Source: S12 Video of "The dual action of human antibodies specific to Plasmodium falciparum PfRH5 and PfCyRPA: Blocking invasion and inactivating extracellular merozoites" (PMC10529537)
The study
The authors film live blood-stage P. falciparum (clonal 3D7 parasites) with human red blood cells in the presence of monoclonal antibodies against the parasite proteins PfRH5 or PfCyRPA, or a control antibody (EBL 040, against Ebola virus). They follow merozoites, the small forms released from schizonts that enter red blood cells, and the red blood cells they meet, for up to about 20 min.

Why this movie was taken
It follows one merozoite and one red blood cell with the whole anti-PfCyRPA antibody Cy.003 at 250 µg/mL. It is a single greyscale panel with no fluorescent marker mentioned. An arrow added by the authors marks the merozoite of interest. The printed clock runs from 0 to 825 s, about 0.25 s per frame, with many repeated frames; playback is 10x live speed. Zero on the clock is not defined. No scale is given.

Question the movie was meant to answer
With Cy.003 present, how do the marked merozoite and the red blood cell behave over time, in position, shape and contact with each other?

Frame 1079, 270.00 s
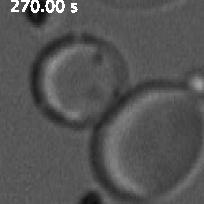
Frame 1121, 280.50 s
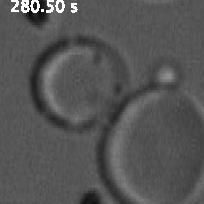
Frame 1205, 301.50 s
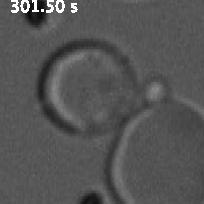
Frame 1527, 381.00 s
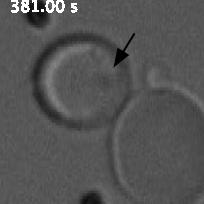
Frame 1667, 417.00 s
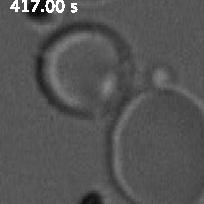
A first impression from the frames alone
The host loses its spicules but settles as a lasting near-sphere and never respreads. Frames: spicules fade between about 228 and 270 s. The outline then stays smooth and round to 825 s, never returning to the broad, scalloped starting form. Established: echinocytosis after invasion is usually followed by recovery of the disc. Inference: this may be a stable sphero-echinocyte end state, from lasting ion imbalance, membrane loss or an imperfect junction or seal under Cy.003. The cell's abnormal starting shape could also be the cause.

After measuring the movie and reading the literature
Red cell stays round after parasite backs out
In one filmed event with a blocking antibody, a red blood cell entered by a malaria parasite spiked, turned smooth and round, and was still round when filming ended about nine minutes later, although the parasite had come back out; the paper's own timings make this slow recovery unsurprising.

Two things cannot be tested here: whether this cell recovers after 825 s, and whether control hosts behave differently, because neither control movie opened (S1, S11) follows an echinocytic host to a late time. All claims below about Cy.003 rest on one host.

A red cell entered by a merozoite usually crenates, rounds up and relaxes to a disc. The first reader saw this host lose its spikes, become smooth and round, and never respread, and proposed a lasting end state.

The observation holds. The host is scalloped until about 135 s, spiked at about 150-225 s and smooth and round by 262-270 s. Deviation from a circle falls from 4-5 px to about 1.8 px and stays there to 825 s. Rim radius rises 9% by about 330 s, then shows no net change, and contrast stays steady, so nothing suggests lysis. A fixed object keeps its sharpness. Cell height is unknown, so 'sphere' is inferred.

The reader missed the main event: the authors mark the merozoite regressing at about 375-412 s. Rounding came before visible regression.

The end-state reading is not supported. The paper already says hosts become spherical, and that echinocytosis under Cy.003 lasts 1157 s on average against 754 s in control. Only 680-720 s are seen here; 9 of the 10 Cy.003 points I can separate in S2D last longer. Some of those may be limited by recording length, so they do not prove recovery.

Other hosts are mixed. In S3, under an anti-PfRH5 antibody, one disc-shaped host rounds at about 70 s and holds a radius of 15.5-16.0 px to 599.5 s. Another in the same field is respreading by 600 s. S5's host never became spherical. S7 is the same cell as S12. So long rounding occurs in 1 independent host, and lasting smoothness in none.

Against my reading: this host is smooth where the paper shows spikes, shows no respreading, and its radius grew 9% while the S3 host's grew about 2%. That leaves room for a non-lytic sealing defect, resembling SUB2-null parasites, whose hosts often stay rounded and lyse, sometimes ejecting the merozoite. But growth stopped before visible regression, and returning spike material could explain it. I give this 0.1.

The scalloped start alone is not enough: one contacted hexagonal neighbour kept its size. It could still affect smoothness.

Verdict: a real example of slow echinocytosis, already quantified for this antibody. The only unreported detail found is one regressed host that turned smooth and stayed round.

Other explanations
(1) Poor membrane seal with swelling short of lysis: about 0.12. For: regression; SUB2-null hosts often stay rounded then lyse, sometimes with merozoite ejection; 9% radius growth, larger than the about 2% in S3. Against: growth ends by about 300-330 s, before visible regression; no contrast loss to 825 s; spike material returning to the body would also raise radius. Volume not measurable here. 
(2) Lasting end state from membrane loss or ion imbalance: about 0.05. For: no respreading seen. Against: no test exists in these data; 1 of the 2 S3 hosts followed respreads. 
(3) Scalloped start as sole cause: about 0.07. For: 1 of 1 smooth host started scalloped, and the disc-start S3 host kept or regained fine bumps, so the start may matter for smoothness. Against: 1 of 1 measured hexagonal neighbour in S7 stays at radius 18.2 to 18.4 px from start to end (18.2-20.1 between) while the host goes from about 16.1 to about 13.1 px; that neighbour was contacted by merozoites but did not crenate, so it tests shape alone, not invasion of a scalloped cell. 
(4) Focus or splice artefact: about 0.01.

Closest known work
Nearest: PMC10529537 (source, opened): same cell, and prolonged Cy.003 echinocytosis is already quantified. Left as new: only that the host of one regressed invasion went smooth before regression and stayed so about 410 s after it. 
PMC7723409 (passages read): hosts of SUB2-null merozoites often remained rounded, then lysed, sometimes with ejection of the merozoite; same rounding and ejection, but genetic cause and lysis. 
PMC4344246 (passages read): recalls delayed recovery of host shape in AMA1 knock-down and suspects a resealing defect; different block. The original AMA1 paper was not found in one search. 
PMC8206130 (passages read): host becomes more spherical straight after invasion and usually recovers in minutes; no long hold. 
PMC9712106 (echinocytosis passages read): loss of PCRCR components gives no invasion or echinocytosis; no rounded host described in those passages.

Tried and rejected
Whole-outline segmentation in S12 followed the inner rim and leaked into the neighbour; replaced by free-side circle fits. Swelling from projected size: final-to-initial radius ratio about 0.82 in S7 and about 0.77 in S3 (different edge definitions for disc and round stage); volume cannot be settled without height. Contour roughness in S7 failed to separate host from neighbour (host late 0.034-0.060, neighbour 0.030-0.058), so smoothness is shown only in S12. First S3 outline fit failed; redone by circle tracking. S7 as a repeat: rejected, same cell. S1 and S11 as late-shape controls: rejected.

